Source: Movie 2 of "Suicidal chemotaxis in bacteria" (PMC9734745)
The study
The authors use dual-inlet microfluidic devices and automated cell tracking to follow surface-attached Pseudomonas aeruginosa, which move by pili-based twitching, in stable spatial gradients of antibiotics, and ask whether the gradients affect the direction of movement.

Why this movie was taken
Most of the work uses strain PAO1; this movie compares it with two other strains. Left panel PAO1, middle PA14, right PAK (labelled). Nutrient medium (tryptone broth) flows through the top half of each channel, and the same medium with ciprofloxacin through the bottom half, up to 10 times the minimum inhibitory concentration. Both halves also contain 10% cell-free supernatant from liquid cultures, apparently of the same strain. Flow runs along the channel, at right angles to the gradient. Cells appear white on black; no fluorescent marker is described, and the images are probably processed brightfield. The bright curved object at the right edge of each panel is not identified. The printed clock starts at 0 min and reads 400 min in the last frame, about 1 min per frame. No scale bar.

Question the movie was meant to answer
How do cells of each strain move and become distributed across the ciprofloxacin gradient over time, and do the strains differ?

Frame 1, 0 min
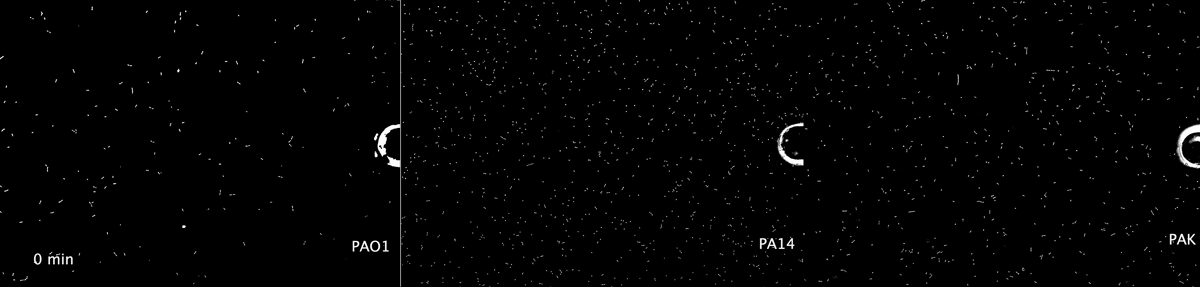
The system is *Pseudomonas aeruginosa* living on a surface, where each rod crawls by extending type IV pili, anchoring their tips and retracting them. Earlier work showed that solitary twitching cells can bias their direction in chemical gradients by reversing more often when heading the wrong way (PMC11371657), through the Pil-Chp sensory pathway. Here, diffusion between two parallel streams sets up a ciprofloxacin gradient running from the antibiotic-free half (top) to the drug half (bottom). Ciprofloxacin traps gyrase and topoisomerase IV on DNA, causing breaks; damaged cells typically induce the SOS response, stop dividing and elongate. Supernatant is equal in both streams, so secreted products start without an imposed gradient. The test is whether cells move up, down or indifferently to the drug, as distinct from simply growing better where it is dilute.

At 0 min all three strains are sparse founder populations, scattered on both sides with no obvious accumulation along the gradient. PAO1 has roughly a third as many attached cells as PA14 or PAK, so later densities must be judged against different starting numbers. Most cells are short single rods, and some end-to-end pairs are probably recently divided sisters. I see no large microcolonies, but one PAK cell on the antibiotic-free side is already elongated, so long cells are not automatically drug-induced. One still frame cannot show whether cells are already twitching.

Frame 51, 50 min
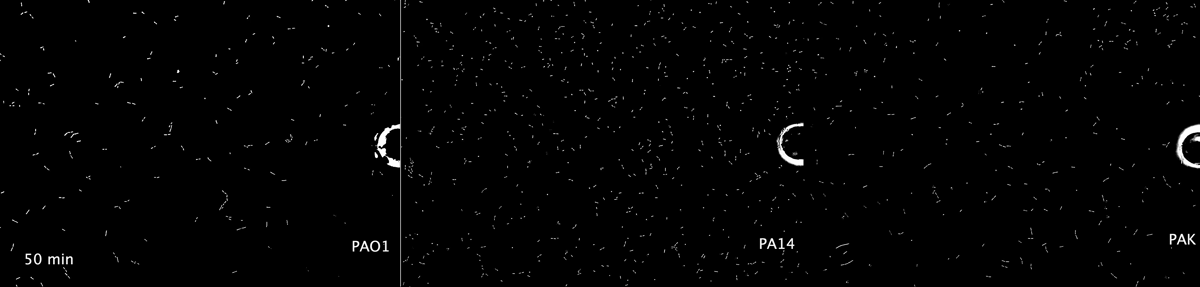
The three founder populations respond differently to the surface before any sorting along the gradient: PAO1 grows, PA14 roughly holds its numbers, and PAK loses about 40% of its attached material in the first 20 min and has recovered little by 50 min. PAK's early loss fits weakly attached cells leaving with the flow.

PAO1 cells are longer and more often sit in pairs or small loose groups, as expected when rods elongate, divide and stay near their sisters. These groups occur on both sides, so growth has not visibly stopped toward the drug. Ciprofloxacin damage usually takes time to halt division, and some lengthening there could be early SOS filamentation, but size alone cannot separate that from ordinary growth.

In PA14, a compact cluster builds up from about 25 min near midchannel, probably a small microcolony from local division, though converging cells could contribute. Many PA14 and PAK cells twitch to new places within minutes, while most PAO1 cells shift less. Among moving cells that can be followed for several minutes around midchannel, as many head away from the drug as toward it in PAO1 and PA14, so movement is not yet directed; too few PAK cells can be followed to judge.

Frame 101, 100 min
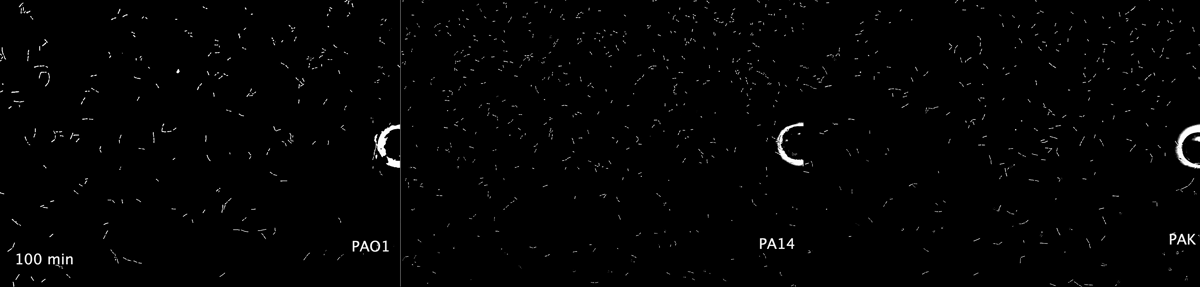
PA14 and PAK are becoming unevenly distributed, with more cells on the antibiotic-free side. In PA14, the drug half thins mainly after about 75 min, while the opposite half stays well populated and its small midchannel cluster loosens. PAK, sparse at 50 min, repopulates the drug-free half and midchannel, and many of its rods lengthen, as in growing cells. Growth, division and probably reattachment could all contribute, but few PA14 or PAK cells keep their positions, so lineages cannot be followed.

On the drug side, ciprofloxacin probably slows division as DNA breaks accumulate. Stalled division alone would not remove cells, however, so the PA14 decline also needs detachment, lysis or movement away. Retreat is the least likely: moving PA14 cells that can be followed in the drug half head both ways about equally. A slight excess toward the drug among PA14 cells on the drug-free side of midchannel (42 against 23) is too small to build on, and PAO1 and PAK show no clear bias.

PAO1 cells lengthen and form more pairs and loose groups, especially on the drug-free side. Many of its groups stay roughly in place, and elongated rods persist on the drug side; those could be early SOS filaments or simply undivided growing cells.

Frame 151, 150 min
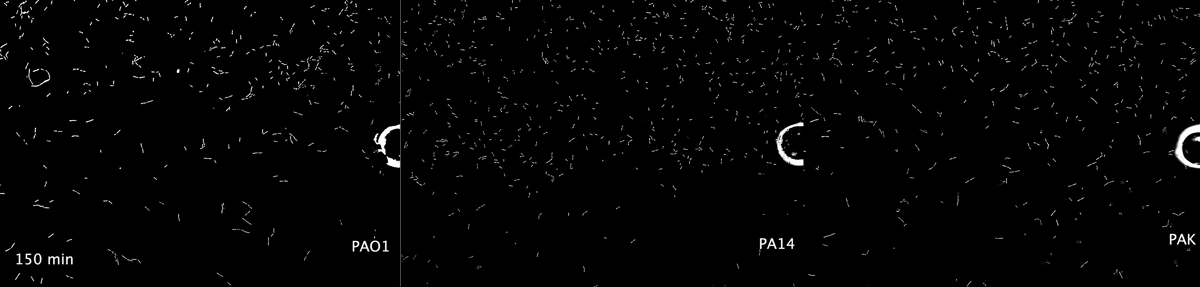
The gradient now begins to steer cells as well as to separate a growing population from one that no longer replaces itself. Just on the drug-free side of midchannel, moving PAO1 cells that can be followed for several minutes head toward ciprofloxacin about four times as often as away (25 against 6). PA14 cells at midchannel do so about three times as often (32 against 11). Cells farther out on the drug-free side show no such preference, and PAK shows none yet. A response tied to where the gradient is steep fits chemotaxis toward the drug.

PAO1 nearly doubles on the antibiotic-free side, where loose groups fill in with short rods, as expected from continued division. Toward the drug its numbers stay level or fall and many rods are long, with several staying nearly in place throughout. That contrast strengthens the case for SOS filamentation, in which the inhibitor SulA blocks FtsZ while the cell keeps lengthening.

PA14 clears further from the drug side, leaving a fairly sharp boundary just past midchannel. Its mostly short cells become dense along that boundary. Directed arrival from the drug-free side probably contributes, with local division, whereas retreat from higher drug is not supported. PAK also thickens on the drug-free side and thins toward the drug, but keeps scattered elongated cells there.

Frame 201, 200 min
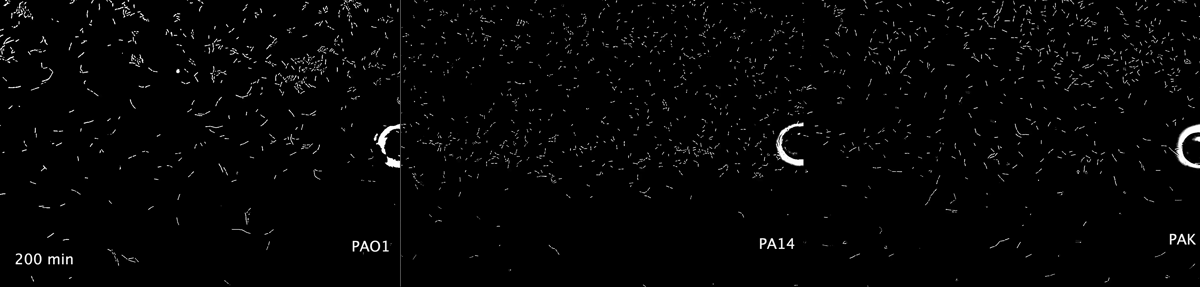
Twitching toward ciprofloxacin is now clear in PAO1 and PA14. On the drug-free side of midchannel, moving cells that can be followed head toward the drug four to five times as often as away (PAO1 41 against 9; PA14 52 against 12), while cells far out in the drug-free stream lean little or not at all. PAK moves actively but without a significant bias.

PA14's band along its boundary is now denser than its drug-free side. Growth alone would not put the peak there, and arriving cells can. Its edge stays close to where it was, with some longer cells just beyond, so cells that go farther probably die, detach or stop multiplying. They are not avoiding the drug.

Division continues in dilute drug. In PAO1's drug-free half, an open group of short rods fills in where it stood, pointing to local division with sisters staying close. Nearer midchannel the rods are longer and sparser, yet one lengthens almost in place and looks like two end-to-end cells by about 183 min, so division probably continues there, perhaps delayed by mild SOS induction. Farther toward the drug, a few long PAO1 cells persist without multiplying. PAK multiplies steadily on the drug-free side, gathers loosely near midchannel, and keeps scattered long rods toward the drug.

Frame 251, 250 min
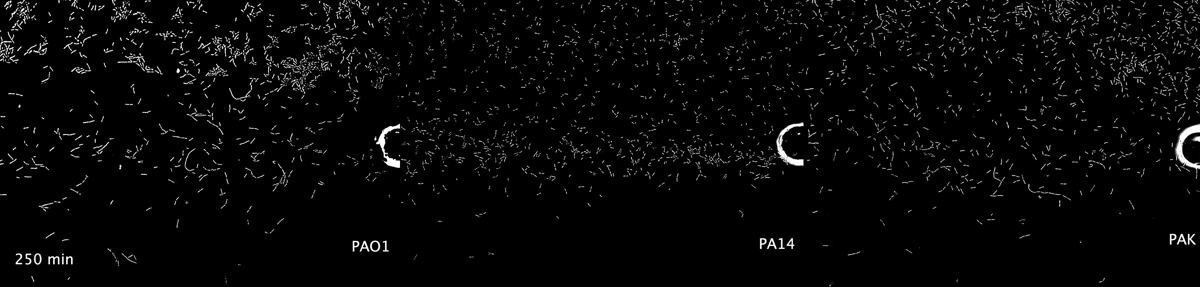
All three strains now twitch up the ciprofloxacin gradient, PAK having joined in this interval. On the drug-free side of midchannel, moving cells that can be followed head toward the drug rather than away by 57 to 8 in PAO1, 45 to 20 in PA14 and 61 to 25 in PAK. Cells far out in the drug-free stream still show no preference.

This net arrival explains what growth cannot: a peak in intermediate drug. PA14's band becomes twice as dense as its drug-free side while its edge holds still. PAO1 is forming a looser band at midchannel, with a sparser zone between it and the drug-free groups, and PAK gathers there too. Retreat from high drug is not supported, because in all three strains even the moving cells on the drug-facing flank mostly head deeper.

PAO1's drug-free groups pack tighter without travelling, so sisters from continued division stay close. At midchannel its cells include long, curved ones, as expected if dilute ciprofloxacin delays septation more than elongation. One of these elongated cells shifts stepwise toward the drug while lengthening and bending, so mild damage has not stopped surface movement. PAO1's drug-facing flank begins to fill, while the deepest zone stays nearly empty apart from a few static cells.

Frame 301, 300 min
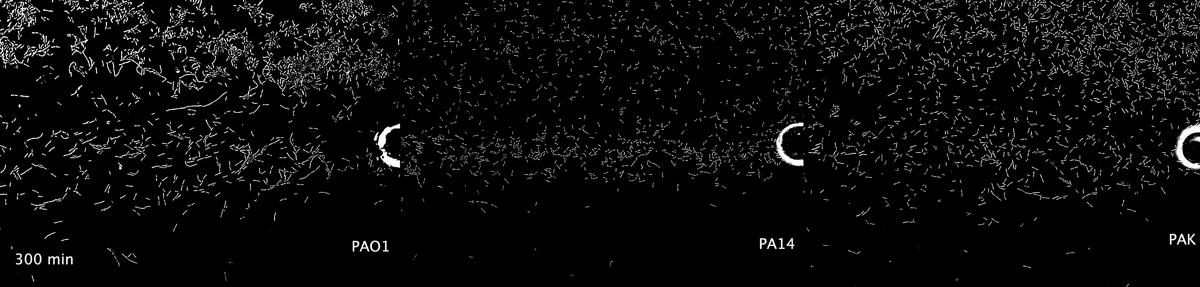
Directed twitching keeps delivering cells into intermediate drug, so density peaks there and not only where drug is lowest. In PAO1's sparse strip, moving cells that can be followed head toward the drug eight times as often as away (89 against 11), and PAK does so more than twice as often (65 against 28). PA14 shows the bias mainly within its band (76 against 39).

PAO1 forms a denser band around midchannel, separated by a sparser strip from the packed, short-celled groups on the drug-free side. PA14's band is about three times as dense as its drug-free half, and PAK has a distinct but lower midchannel peak. PAO1's drug-facing edge moves deeper and PAK's flank fills, while PA14's edge stays put. About half the PAO1 cells followed in the band still move, mostly toward drug, so the band is not simply a line where cells have stopped.

In PAO1's sparse strip, one long filament lengthens without visible septation, straightening as one end swings along the channel while the other shifts less. It may be an SOS filament, or unseparated daughters, moved by pili or flow; its short neighbours show how unevenly cells respond. PAO1's band also gains long, increasingly entangled cells. In the deepest drug one elongated PAO1 group has stayed put, consistent with arrest or death.

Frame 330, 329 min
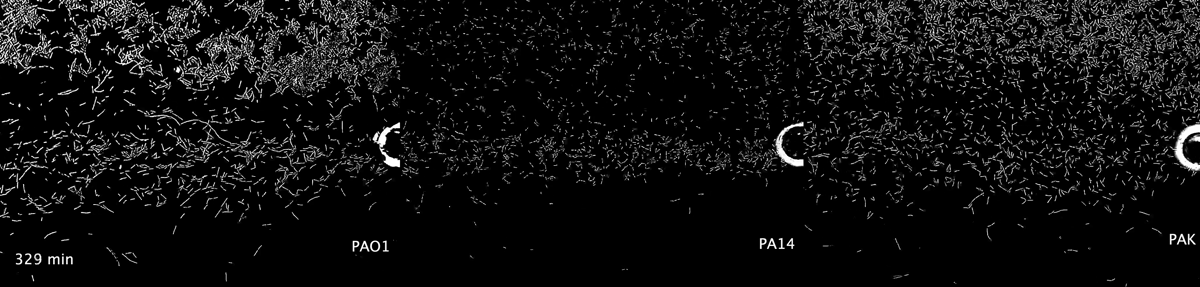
PAO1 and PAK keep accumulating in intermediate drug, fed by cells twitching toward it: moving cells that can be followed on the drug-free side of midchannel go toward rather than away by 73 to 7 in PAO1 and 50 to 7 in PAK. PA14's bias is weaker now, and its band gains little, remaining about three times as dense as its drug-free side. The outer limits of all three bands advance only slightly, but PAO1's drug-facing flank fills in. PAK multiplies strongly on the drug-free side and still keeps a midchannel peak about twice as dense as the gap beside it.

In PAO1's sparse strip, the long filament's formerly drug-free-pointing end swings toward the drug by about 305 min, then extends to the band while the other end shifts less. It therefore keeps growing and being bent, by pili, flow or contact, probably with septation still blocked. By 329 min it is kinked and crossed by other cells, so division can no longer be excluded. Another long cell beside the drug-free groups reaches toward the drug until about 314 min, but that extension then disappears. These reorientations alone show only mobility; it is the many short cells crossing the strip that show biased travel.

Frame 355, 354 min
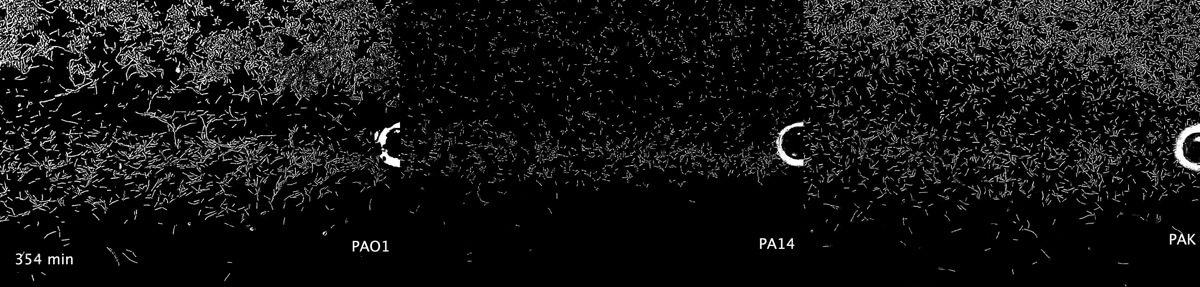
PAO1 adds cells fastest in intermediate drug, and mainly by arrival plus division. Moving cells followed in the sparse strip head toward the drug rather than away by 55 to 4, and the same direction dominates in the band and on its drug-facing flank (48 to 11). The band becomes about half as dense again, with many short and medium rods among the long ones, and its flank thickens and pushes deeper, so the population is advancing into the drug.

The strip between the band and the drug-free groups stays sparser than both. Its short cells change position or are replaced from view to view, and their strong net direction shows that the gap is a zone of transit toward the band; detachment may add to it. Poor growth is an unlikely reason, because drug should be weaker there than in the band.

At the margin of the drug-free groups, long PAO1 cells reach into the strip and become aligned obliquely along the channel. This chain lengthens too much for one cell's growth alone, so several filaments have probably joined up.

PA14's band persists at the same boundary, with cells again biased toward drug. PAK thickens on the drug-free side and at midchannel, and its cells also spread deeper. An elongated PAO1 group deep in drug stays put, consistent with arrest or death.

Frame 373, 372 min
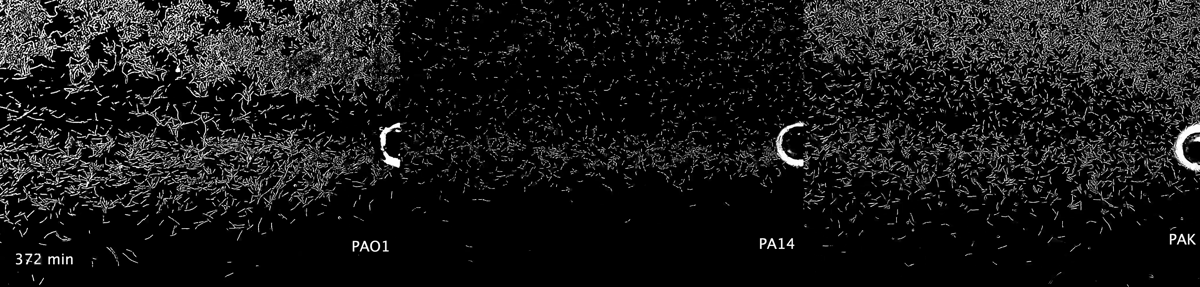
PAO1's oblique chain comes apart, supporting the idea that it was several long cells held together loosely. By about 357 min its outer part has thickened and begun separating, and by 360 min a gap opens. The inner cells stay beside the drug-free group, while the outer cells shift along the channel and rearrange. Movement in that direction fits drag from flow or pili-driven sliding along neighbours, and tells us little about response to the gradient.

The short cells in the strip do tell us. Those that can be followed keep heading toward the drug (58 against 6 away), while most others move or are replaced between views. A long cell near the band stays almost in place, and in the strip long PAO1 cells have tended to keep their positions somewhat better than short ones; in the band itself long and short cells do so about equally, so retention of long cells is at most a minor help. The band still becomes denser, especially along its drug-free edge, where arriving cells and division both can add to it.

PAO1's drug-facing flank also thickens by more than half and moves deeper. PAK's midchannel band stands out from a sparser zone on its drug-free side, and its cells too spread farther into the drug. PA14's edge changes little.

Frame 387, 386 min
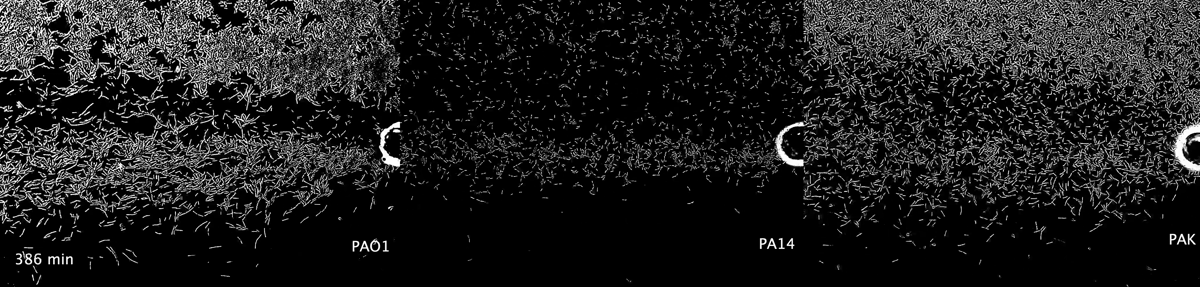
Growth and directed arrival keep thickening PAO1's intermediate-drug band, and its cells push noticeably deeper: scattered rods now reach into the zone that held only a few cells for hours. On the band's drug-free edge, a long curved cell or end-to-end pair keeps nearly the same place while others settle alongside it, forming a small parallel bundle by 386 min. Elongated cells can thus hold position and gather neighbours or daughters, which extends the band locally.

Nearer the drug-free groups, another small cluster stretches into aligned rods along the channel, probably by growth, sliding and flow alignment. Between these two, the short cells keep changing and become fewer from about 380 min, so they turn over quickly and do not build colonies. Across the whole strip, cells that can be followed still move toward the band rather than away (30 against 2), so leaving for the band is a better explanation than detachment alone.

PAK fills in around midchannel, including part of the sparser zone, so its second peak persists but with less contrast. PA14's band stays densest at its old boundary. PAO1's long group deep in drug still neither moves nor multiplies, although mobile cells now appear near it.

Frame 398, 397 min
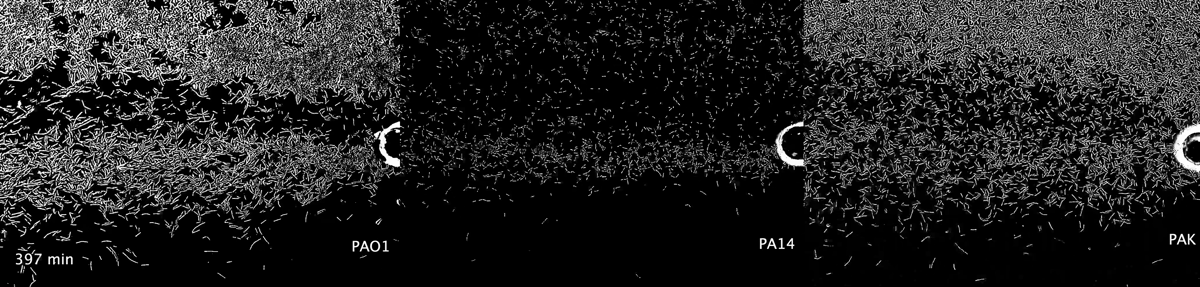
PAO1's intermediate-drug band keeps growing toward its drug-free side, absorbing the small bundle at that edge. The bundle gains aligned cells by about 390 min, then opens into an oblique fan from 392 min and joins the band by 397 min. Its members therefore pivot and slide while the group stays local, so retention there does not mean immobility. Division, newcomers and pili- or flow-driven rearrangement could all contribute.

Across the sparse strip, the aligned rods beside the drug-free groups thicken and meet the packed cells next to them, while gaps within those groups shrink through continued growth. The strip thus narrows from both sides, although its short cells still turn over, and nearly all those that can be followed are heading toward the drug. On the far side of the band, PAO1's flank also keeps filling.

PA14 keeps a narrow band at its old boundary, and PAK a broader one that grades into its drug-free growth. In PA14 only a weak bias remains measurable, and PAK is now too crowded there to follow. All three strains have accumulated in intermediate drug, and the direction of movement measured over the previous hours argues for travel up the gradient over simple growth or retreat from higher drug.

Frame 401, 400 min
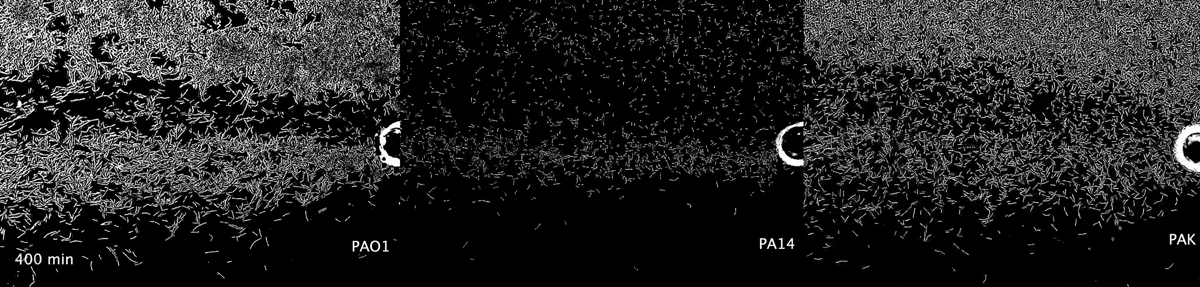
The populations are still growing and have not settled: even over three minutes PAO1's coverage of the surface rises slightly, although that is too short for much division. In PAO1's sparse strip about half of the rods are still close to where they were a minute earlier, and the rest have moved, left or been replaced, as expected of a zone that cells are crossing. The aligned rods beside the drug-free groups and most of the fan at the band's edge stay recognisable. A small gap opens next to that fan from about 398 min and persists, so the edge still loosens locally as well as filling.

All three strains end with growth near zero drug and a second accumulation in intermediate drug. Relative to its surroundings that peak is strongest in PA14, where the narrow band is about three times as dense as the drug-free side. It is large and well separated in PAO1, and weakest in PAK, where drug-free growth nearly merges with it. PA14 ends with few cells beyond the band, while PAO1 and PAK trail into deeper drug. The mobile strip beside a crowded band fits cells travelling up-gradient, which the earlier directed tracks support. PAO1's long static group deep in the drug is consistent with arrest or death, but no stain here reports viability.

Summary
*Pseudomonas aeruginosa* crawls by extending and retracting type IV pili, while ciprofloxacin traps gyrase and topoisomerase IV, breaks DNA and typically blocks division through the SOS response. All three strains begin scattered across the gradient and move without preference for the first 100 min, while PAK loses about 40% of its attached material by 20 min. By 100-150 min the antibiotic-free side holds more cells and the drug side stops replacing its losses. At the same time moving cells near midchannel begin to head toward the drug: PAO1 and PA14 from 100-150 min, PAK from 200-250 min. Cells far out in the drug-free stream stay nearly unbiased.

A second population then builds in intermediate drug. PA14's band exceeds its drug-free side by 200 min, and PAO1's and PAK's peaks are visible by 250 min. PA14's drug-facing edge stays fixed, whereas PAO1 and PAK push deeper, PAO1 by about a quarter of the imaged width between 250 and 397 min. At 400 min the populations are still growing.

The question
Cells of all three strains move toward ciprofloxacin and accumulate partway up its gradient. From 150 to 400 min, away from the bright object and around midchannel, moving cells that could be followed for several minutes went toward rather than away from the drug by 489 to 65 in PAO1, 353 to 190 in PA14 and 320 to 138 in PAK. The shared result is a directional bias, strongest in PAO1. PA14 and PAK cells move more readily overall, and few stay in place for even five minutes, so fewer of their tracks are usable and the comparison of strengths is rough.

Growth alone would put most cells where drug is lowest. Retreat from high drug is not supported, since even cells on the drug-facing flank mostly head deeper once the bias is established. In the study's companion movie, a Δ*pilG* mutant that rarely reverses grows on the drug-free side but shows little bias and builds no comparable intermediate population, while its complemented version spreads into the drug. Division still contributes to the bands here. Death is not reported by anything in this movie; a review of this work describes cells dying after moving to lethal concentrations (PMC12632253).

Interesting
PAO1's strip stays sparser than the populations on either side (300-400 min), although its drug should be weaker than in the band. Cells followed inside it move toward the band about ten times as often as away, so it is largely a transit zone, perhaps also one of detachment. Following whole lineages across it would show how much of the band is arrivals and how much is division.

PA14's drug-free half stays sparse while PAO1 and PAK pack theirs. Weaker attachment or greater dispersal could explain this better than slow growth, in line with work showing that PAO1 lineages commit to a surface sooner than PA14 lineages (PMC7042694), but I am only moderately confident. Counting divisions and departures per cell, including cells in the outflow, would separate these.

PAO1's band contains many long, entangled cells, whereas PA14's holds mostly shorter ones, so the strains may differ in SOS filamentation. Long cells keep their places little better than short ones within PAO1's band, so selective retention is unlikely to build it. About half the followed PAO1 cells in the band still move, so damage has not simply stopped them there. An SOS reporter, a viability stain, a *sulA* mutant and a dye to map concentration would show how far cells travel before arrest, and whether the static long PAO1 group deeper in drug is alive.

